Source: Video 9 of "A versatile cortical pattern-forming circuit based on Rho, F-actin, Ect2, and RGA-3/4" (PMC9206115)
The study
The authors examine how two regulators of the small GTPase Rho, the activator Ect2 (a GEF) and the inactivator RGA-3/4 (a GAP), affect Rho activity and F-actin at the cell cortex in starfish and frog (Xenopus laevis) oocytes and embryos.

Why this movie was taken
The oocyte is very large (about 1.2 mm across), so light-sheet microscopy was used to view much more of its surface than a confocal field covers. One immature Xenopus oocyte expresses untagged, wild-type RGA-3/4 and untagged Ect2 that cannot enter the nucleus (Ect2ΔNLS), plus probes for active Rho (cyan, looks blue in the frames) and F-actin (orange). Single merged panel; the animal hemisphere faces the viewer and half of it was captured. It was lit from two sides and detected with a 10× objective. Frames were taken every 25 s; the printed clock (hh:mm:ss) runs from 00:22:30 to about 02:31:15. What clock zero refers to is not stated. Scale bar 100 µm.

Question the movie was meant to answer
How are active Rho and F-actin distributed over the oocyte cortex, does this change over time, and is it similar across the whole imaged surface?

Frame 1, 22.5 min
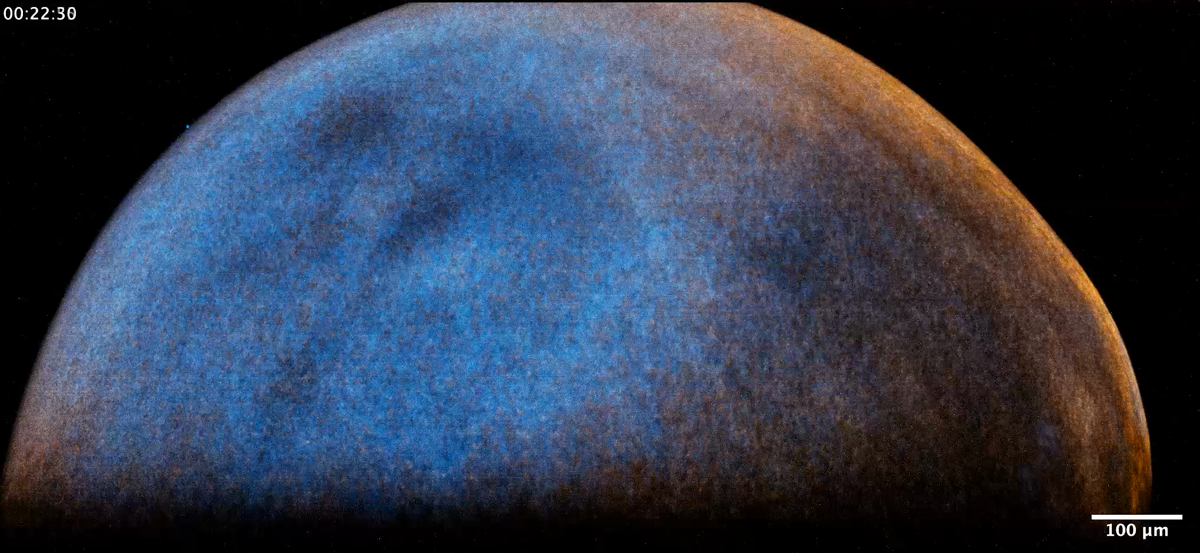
This is a single immature frog oocyte, normally arrested in meiotic prophase with most of its Ect2 held in the giant nucleus. Ect2ΔNLS stays in the cytoplasm, where it can reach the cortex and load Rho with GTP. Active Rho then promotes actin assembly, probably largely through formins. From other work in frog and starfish, Rho activation by Ect2 feeds back on itself, while F-actin recruits RGA-3/4, which switches Rho off with a delay. Fast activation followed by delayed inhibition makes a cortex excitable, able to produce travelling waves of Rho and actin. The movie asks whether supplying both regulators sets this up in a normally quiet cell, and whether the whole surface behaves alike.

At this point the cortex shows no resolvable waves. Active Rho gives a broad, fine-grained signal over much of the animal surface, interrupted by darker patches, and falls off toward one flank, where the F-actin probe dominates, most strongly along the edge. This could reflect real regional differences in Rho activity, but uneven two-sided illumination, pigment and the steep view at the edge could also contribute. One still frame cannot show whether the cortex is quiet or carries waves too fine or faint to see here.

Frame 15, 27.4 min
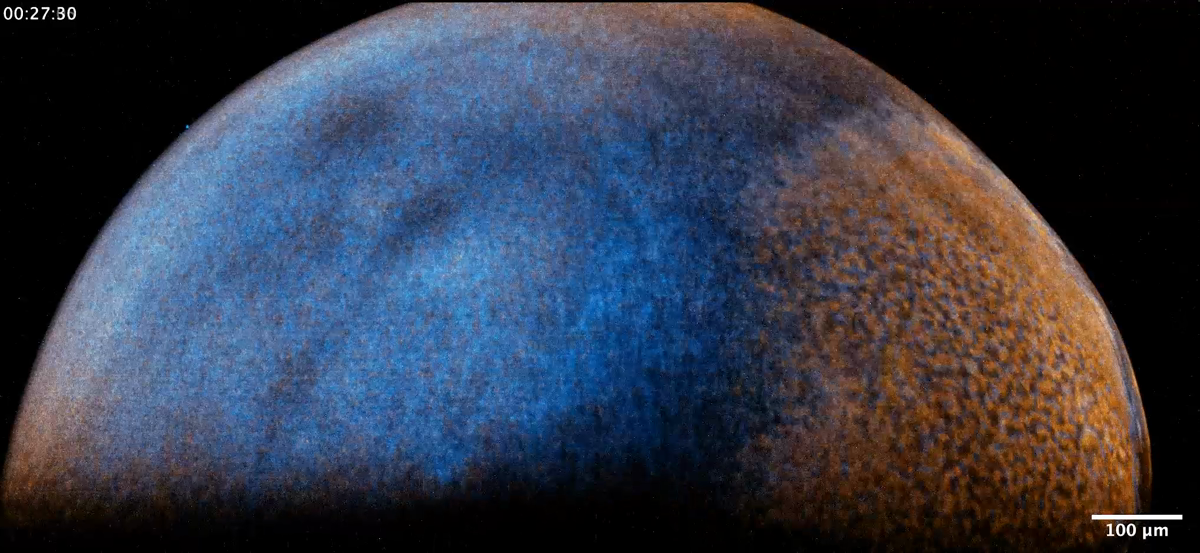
The oocyte cortex has switched, in one region, from a quiet state to a patterned one, and this state is spreading. A small pale patch, where active Rho and F-actin signals overlap, appears low on the F-actin-rich flank at about 23 min, where a faint Rho spot was already present. Its front then crosses more than 300 µm in four minutes, slowing from roughly 1.5-2 µm/s to about 1 µm/s once surface curvature is allowed for. That suggests a self-propagating switch, with Rho activation igniting neighbouring cortex, although a timed sequence of local activations could look similar.

Rho rises first at each place and F-actin follows 15-30 s later, then climbs for another minute or more, as expected if it assembles downstream of Rho. From about 26 min this F-actin-rich sheet breaks into interlocking Rho-rich and actin-rich patches, two to three minutes behind the front, consistent with actin-recruited RGA-3/4 extinguishing Rho locally. Ahead of the front, the F-actin signal falls, leaving a darker Rho-dominated band; the cause is unclear. The far side remains unpatterned.

Uneven lighting alone therefore cannot explain this flank's earlier dimness.

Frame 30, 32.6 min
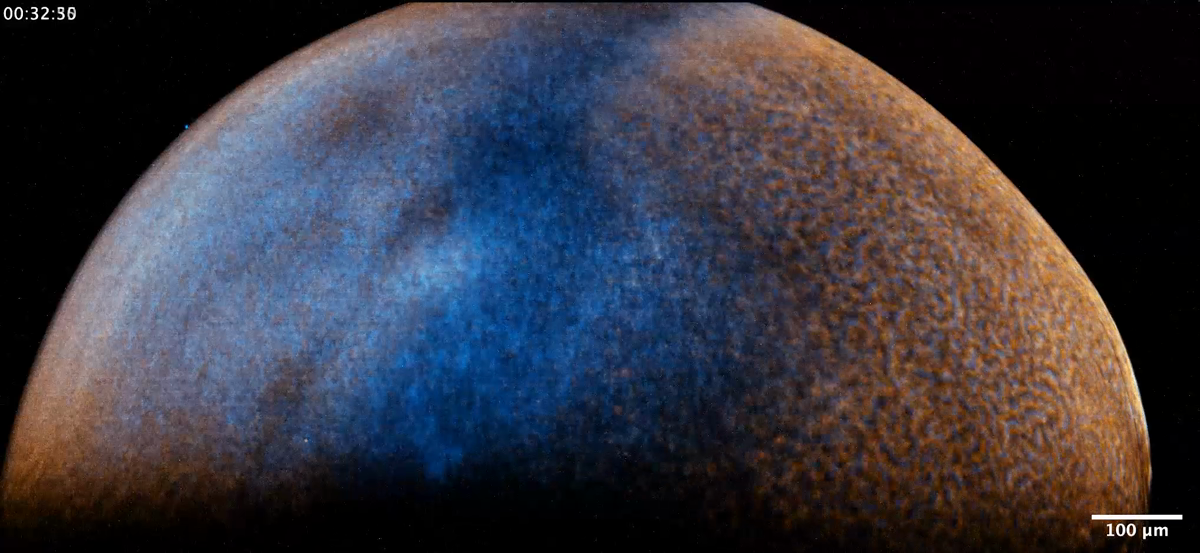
The excitable state keeps invading the animal cortex, but more slowly than at first and not equally strongly everywhere. Nearer the top of the oocyte, the pale front advances roughly 200 µm in five minutes, about 0.6-0.7 µm/s. Across the middle F-actin starts to recover at a similar pace, but only weakly and gradually, as faint patches without a strong F-actin sheet. Local differences in Ect2, RGA-3/4 or Rho could explain this, but none is measured here.

Behind the front, the first F-actin surge gives way to an alternating pattern. Isolated patches become a labyrinth of short, curved Rho and actin bands, roughly 20-25 µm apart. This fits waves colliding and turning away from cortex still inhibited by actin-recruited RGA-3/4.

The low-actin band moves ahead of the front, so actin loss probably belongs to the transition. It is called Rho-dominated only because so little F-actin is left: the Rho probe's signal falls there too, by about a third in the middle. The far side remains unpatterned.

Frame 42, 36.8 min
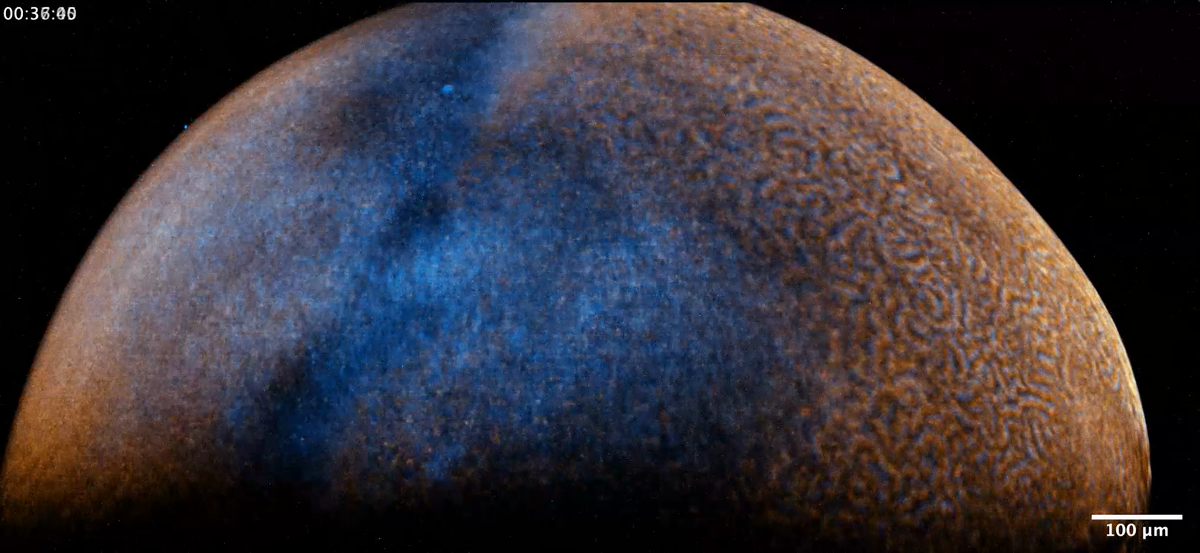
The switch to the excitable state is still crossing the oocyte, but more slowly. Near the top, the pale front advances roughly 130 µm in four minutes, about 0.5 µm/s. The low-actin band moves ahead of it and narrows. Low on the far side, an actin-tinged patch loses its F-actin signal gradually as this band arrives, strengthening the case that a fall in cortical actin precedes the surge. Lower actin would recruit less RGA-3/4 and might make Rho easier to ignite, but this is a guess.

The cortex further ahead is not simply waiting. On the outer far flank the F-actin signal has risen by roughly half since the first frame, while the Rho probe has already lost about a third. Rho therefore begins to decline there before the actin does, so falling Rho activity could be what lets the actin disassemble; bleaching is a poor explanation, because the decline starts later in cortex further from the front.

Behind the band, the central cortex regains fine mixed Rho and F-actin speckle without a strong actin sheet, so it is changing too, only weakly. On the first flank, short bands have joined into longer curved ones, some nested like spirals or targets, as expected when waves organise each other through their refractory wakes. The far side still lacks waves.

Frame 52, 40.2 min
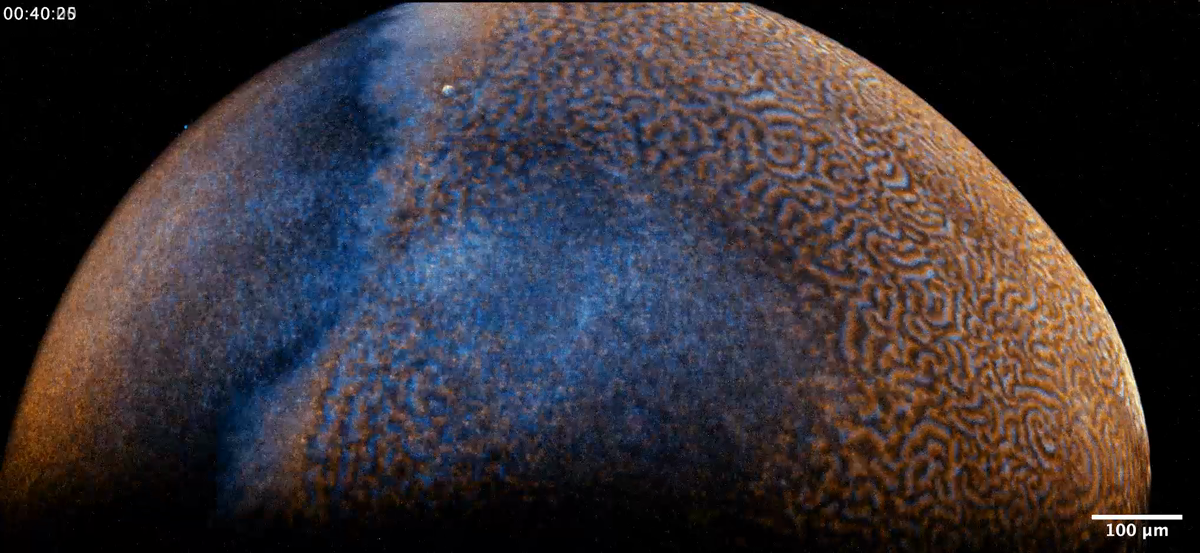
The excitable state has now taken hold on the far side of the weak central cortex, so waves surround much of that centre. The lower cortex that had shown only mixed speckle resolved from about 37.5 min into separate Rho and F-actin patches, then short bands, so its weak response was partly a delay. The centre itself still lacks clear bands, probably because its balance of Ect2, RGA-3/4 or actin differs, although weaker detection could hide faint waves.

The front is now at its slowest: near the top and low down it advances about 80-110 µm in 3.4 minutes, roughly 0.4-0.5 µm/s. The low-actin band still leads. Behind it Rho rises first and F-actin follows about 40 s later, after which the cortex breaks into patches two to four minutes behind the front, a lag compatible with delayed RGA-3/4 inhibition.

Well ahead of the front, the Rho probe's signal keeps sinking on the far flank and F-actin has begun to follow it down. Ignition therefore starts from cortex low in both, not from cortex with Rho already high. Nearer the top, some bands behind the front form nested rings. The outer far flank remains unpatterned.

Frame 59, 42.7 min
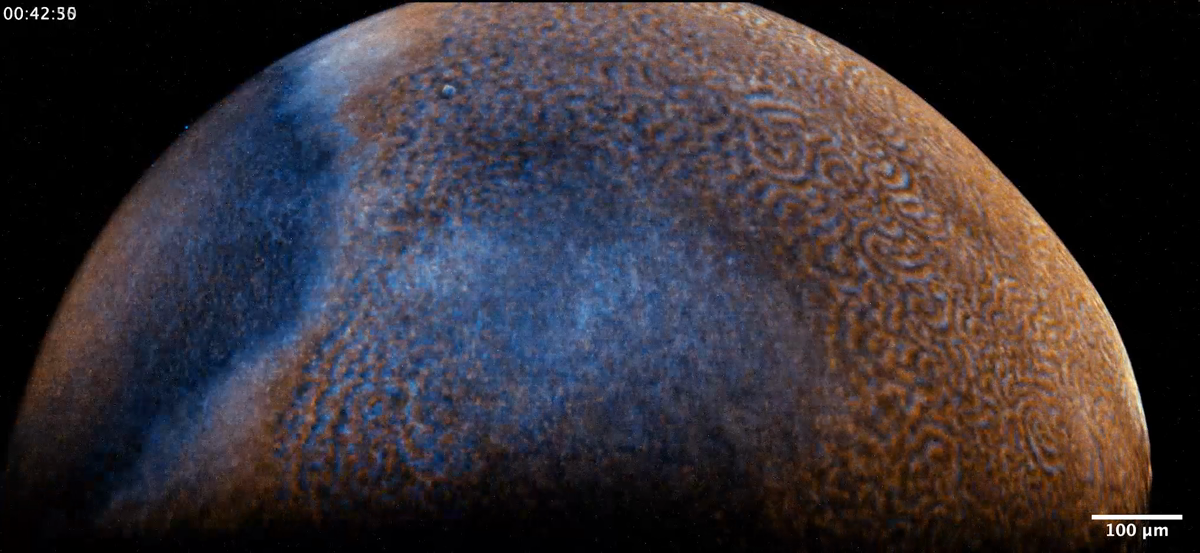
The oocyte is now clearing cortical F-actin well ahead of the wave-forming front. Across the far flank, F-actin fades until it remains mainly along the edge, and the low-actin band there widens instead of narrowing as it did earlier: the clearing sweeps outward at roughly 1 µm/s or more while the front moves at only about 0.4-0.5 µm/s. Actin loss can therefore outrun the later surge, so the two are probably separate steps of the transition. The Rho probe in the same cortex has fallen to about half its early level, so the clearing is not a loss of actin alone. Less active Rho would mean less actin assembly, but what lowers Rho is not shown.

The front now slants: it shifts about 120 µm along the flank low down in 2.5 minutes, but perhaps 50-60 µm across the middle. At its edge a thin Rho-rich rim precedes the mixed zone and the actin-rich sheet, with F-actin about 40 s behind Rho, the order expected if Rho drives assembly. Behind it, patches join into curved bands, many roughly parallel to the front, suggesting that neighbouring cortex inherits its phase from the time the front passed. The centre still lacks clear bands.

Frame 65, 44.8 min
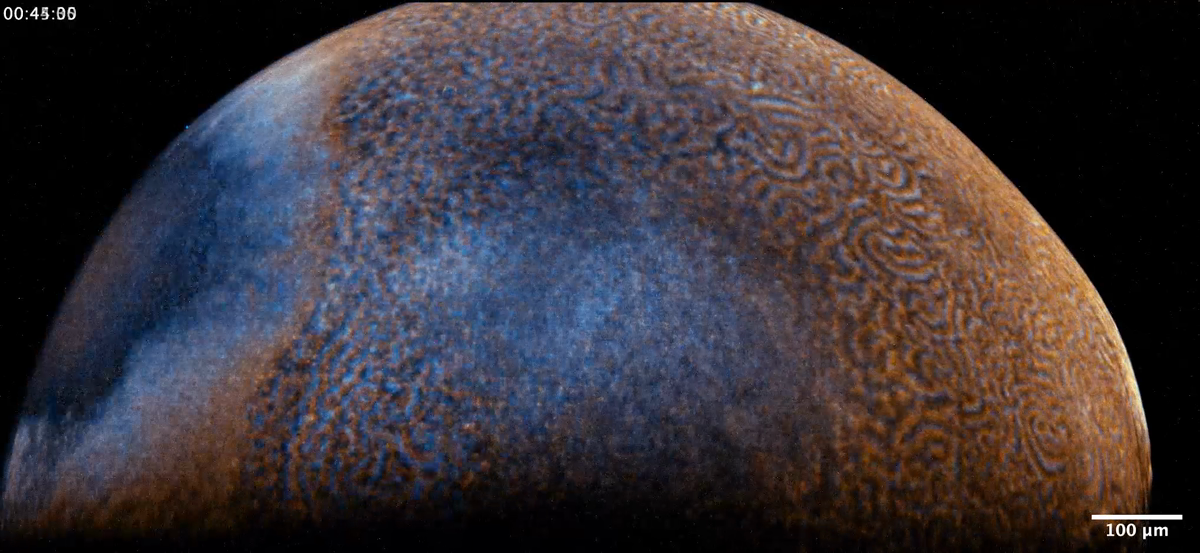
The excitable state is now closing in on the last unpatterned flank from two sides. From about 43.7 min, a pale Rho and F-actin patch rises low at the outer edge, still separated from the main front by actin-poor cortex, and by 44.8 min the two have joined. The patch could be a second ignition site, or the same front arriving around the hidden side of the oocyte; this view cannot tell.

The front's middle, which had lagged, advances roughly 100 µm in two minutes, about 0.8 µm/s, catching up with the lower part. F-actin also fades along the outer edge, so clearing has reached nearly the whole remaining flank before ignition. There F-actin has lost most of its signal and the Rho probe more than half. That fits loss of both preparing the cortex, perhaps by lowering actin-recruited RGA-3/4, though it does not prove it is required.

Behind the front, more of the actin-rich sheet breaks into bands. The centre still lacks clear bands.

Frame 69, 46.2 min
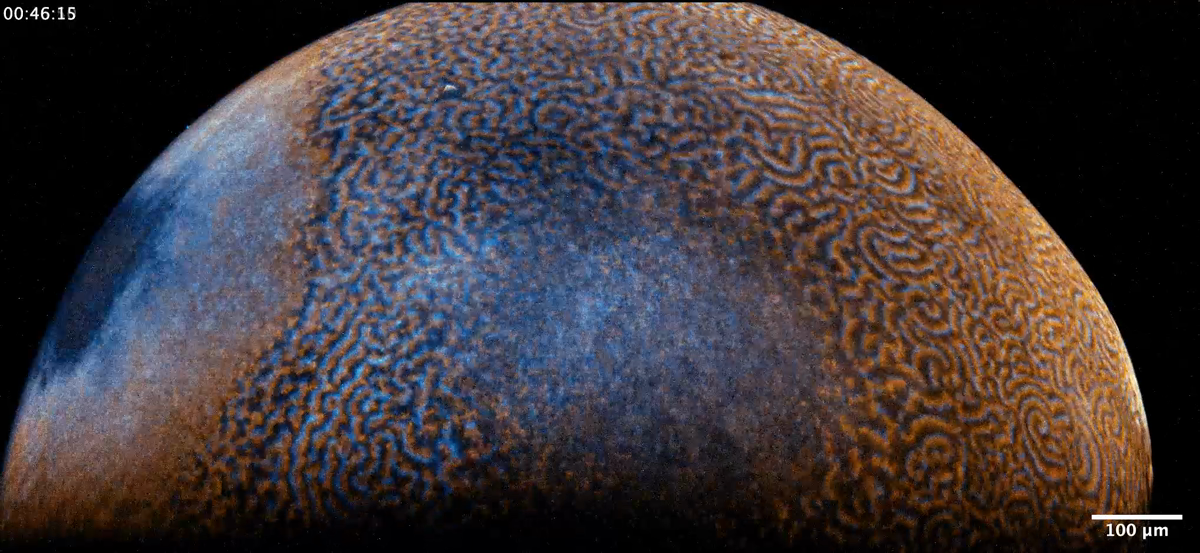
The excitable state has nearly enclosed the last quiet cortex, leaving a lens-shaped island at the outer flank. The pale Rho and F-actin front closes on it from above, below and the inner side. Through the middle it moves about 80 µm in 1.4 minutes, roughly 1 µm/s, an underestimate where the surface curves away. Inside the island the remaining faint F-actin fades before the front arrives, so clearing again precedes ignition.

The boundary where the cortex breaks into waves lags, advancing perhaps 45 µm low down and less across the middle. The intervening sheet of mixed Rho and F-actin therefore widens and becomes richer in F-actin. Ignition and patterning thus travel separately. Probably each region needs time to build actin, and with it RGA-3/4, before inhibition can carve out waves.

Bands now look sharper around the centre, but blended exposures earlier exaggerate that change. The centre itself still shows only mixed speckle.

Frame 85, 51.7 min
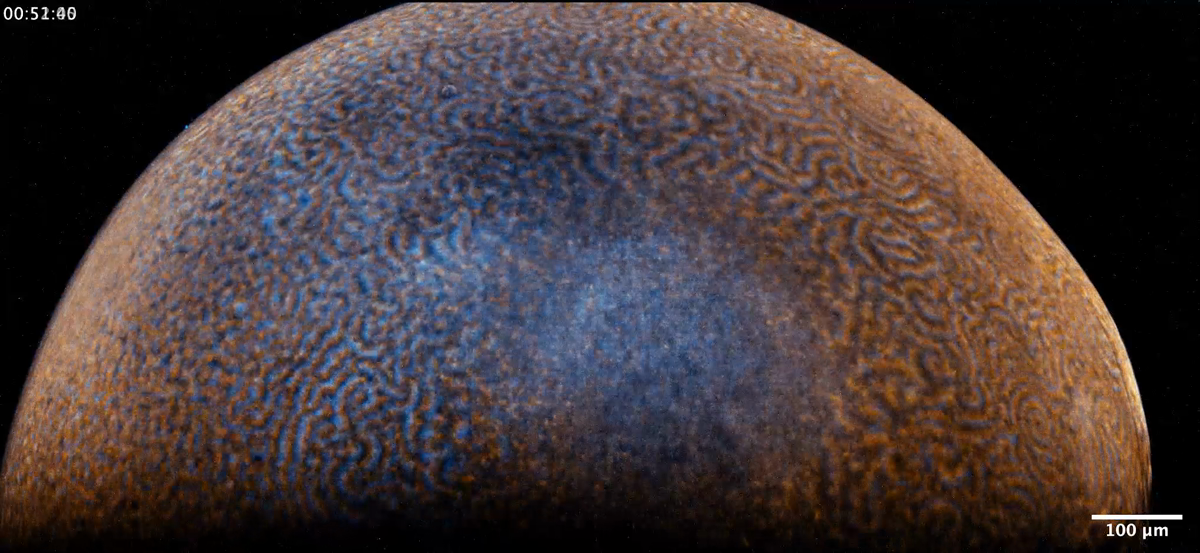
The oocyte has finished switching its visible cortex into the active state, leaving only the weak centre without clear bands. The last actin-poor island at the outer flank ignites from its margins within about 1.5 minutes. Rho leads: it reaches half its rise about 30-40 s before F-actin and peaks near 47.2 min, then falls as F-actin climbs on to a peak near 50 min. That order is the clearest view of Rho driving actin assembly and actin-linked inhibition following. No quiet cortex remains in view after about 48 min, roughly 25 minutes after the first patch.

Since about 30 min, each place outside the weak centre has ignited about five minutes after its F-actin half fell, whether the front was slow or fast. Clearing and ignition are therefore probably timed steps of one process.

Patterning follows as a second sweep. Its boundary covers about 45 µm in the first 1.7 minutes, then about 100 µm in the next two, nearly 0.8 µm/s, and approaches the edge by 51.7 min. Low on the outer flank it comes five to six minutes after ignition, against two to three on the first flank. That supports ignition and inhibition as separate steps, with actin-recruited RGA-3/4 probably setting the second.

Behind the boundary, irregular patches lengthen into bands.

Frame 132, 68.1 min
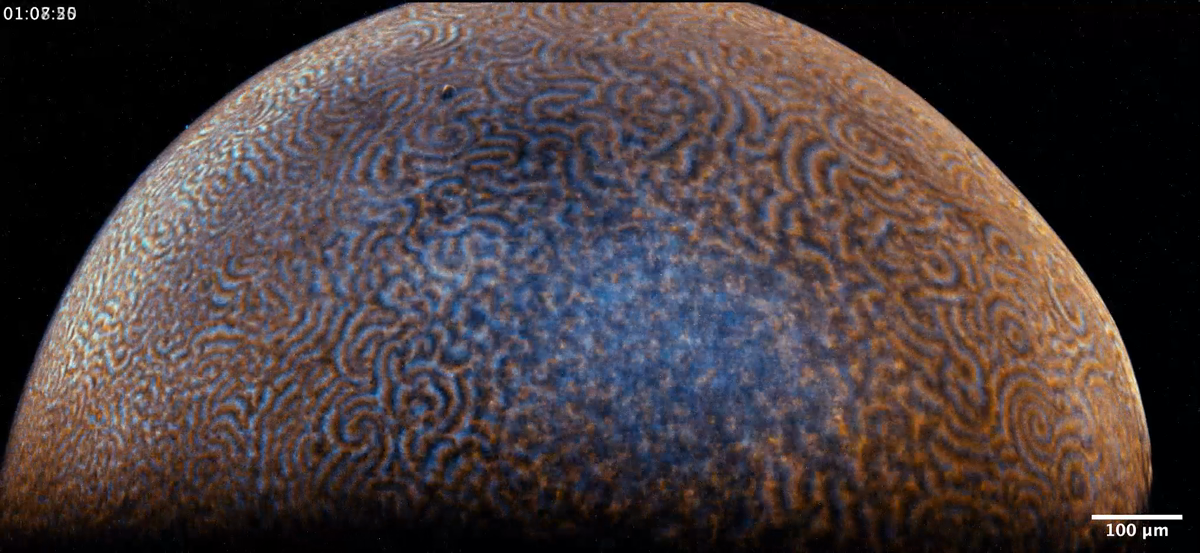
The oocyte cortex is no longer recruiting territory but organising its waves. The flank that ignited last resolves into distinct Rho and F-actin patches by 54.5 min and bands by about 62 min, so its patterning was delayed, not blocked. Elsewhere, short bands lengthen into smoother curves, spirals and nested rings. On the first-activated flank, one ring set stays near the same site from about 54 to 68 min and becomes larger and more regular. It probably persists because a wave end keeps circling into recovered cortex, with no special pacemaker needed.

Each patch of waving cortex fires about every 130-165 s, with Rho rising about 30-35 s before F-actin, as expected if Rho drives assembly and actin-recruited RGA-3/4 then switches Rho off. The bands travel at only about 0.15 µm/s, several times slower than the front that switched the cortex on, so that front was not simply one of these waves. Cycles lengthen by some 10-20 s over these minutes while wave speed hardly changes, so recovery is probably slowing.

The centre now responds too. Its speckle, irregular until the mid-50s, coarsens and begins cycling about every 140 s, with F-actin patches clear by 62.5 min and larger Rho and actin patches by 68 min. Its weakness was therefore partly a delay, although something, perhaps too little RGA-3/4 or actin, still prevents long bands.

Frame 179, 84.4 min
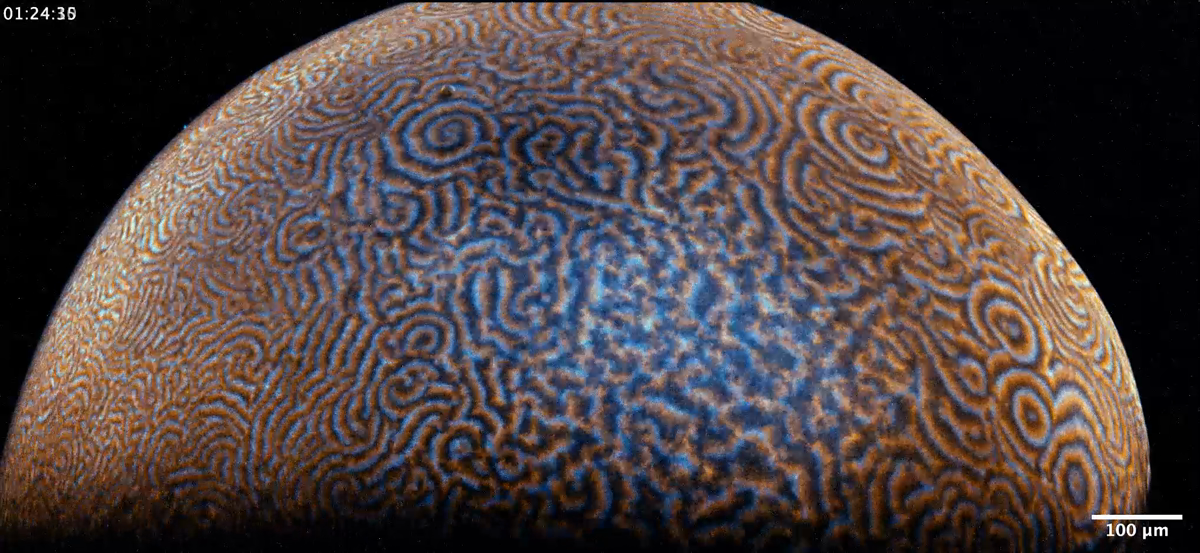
The last weak region of cortex is becoming excitable, so the whole visible surface now makes waves, though not of equal quality. The centre's Rho and F-actin speckle coarsens first along its lower side and margins, with clear patches by about 74 min. These join into short, crooked bands by 82 min and fill most of the centre by 84 min. Many bands carry Rho along one side and F-actin along the other, and at each point F-actin now peaks about 34 s after Rho in a cycle of roughly 170 s, as expected if a moving Rho front is followed by actin, with RGA-3/4 shutting it down. The centre was therefore delayed, not incapable. Its bands remain broken and broadly spaced, about 35 µm apart against 20-30 µm elsewhere, mainly because its waves travel faster for a similar cycle; weak or late inhibition could allow that.

Around it, ring and spiral centres hold their sites. Several stacked sets persist on the first-activated flank from about 74 min, and one near the top grows as its rings travel outward, probably because circling wave ends entrain their neighbours. The outermost part of the last-activated flank cycles faster, about every 130 s, and keeps finer, closer bands, partly foreshortened by curvature.

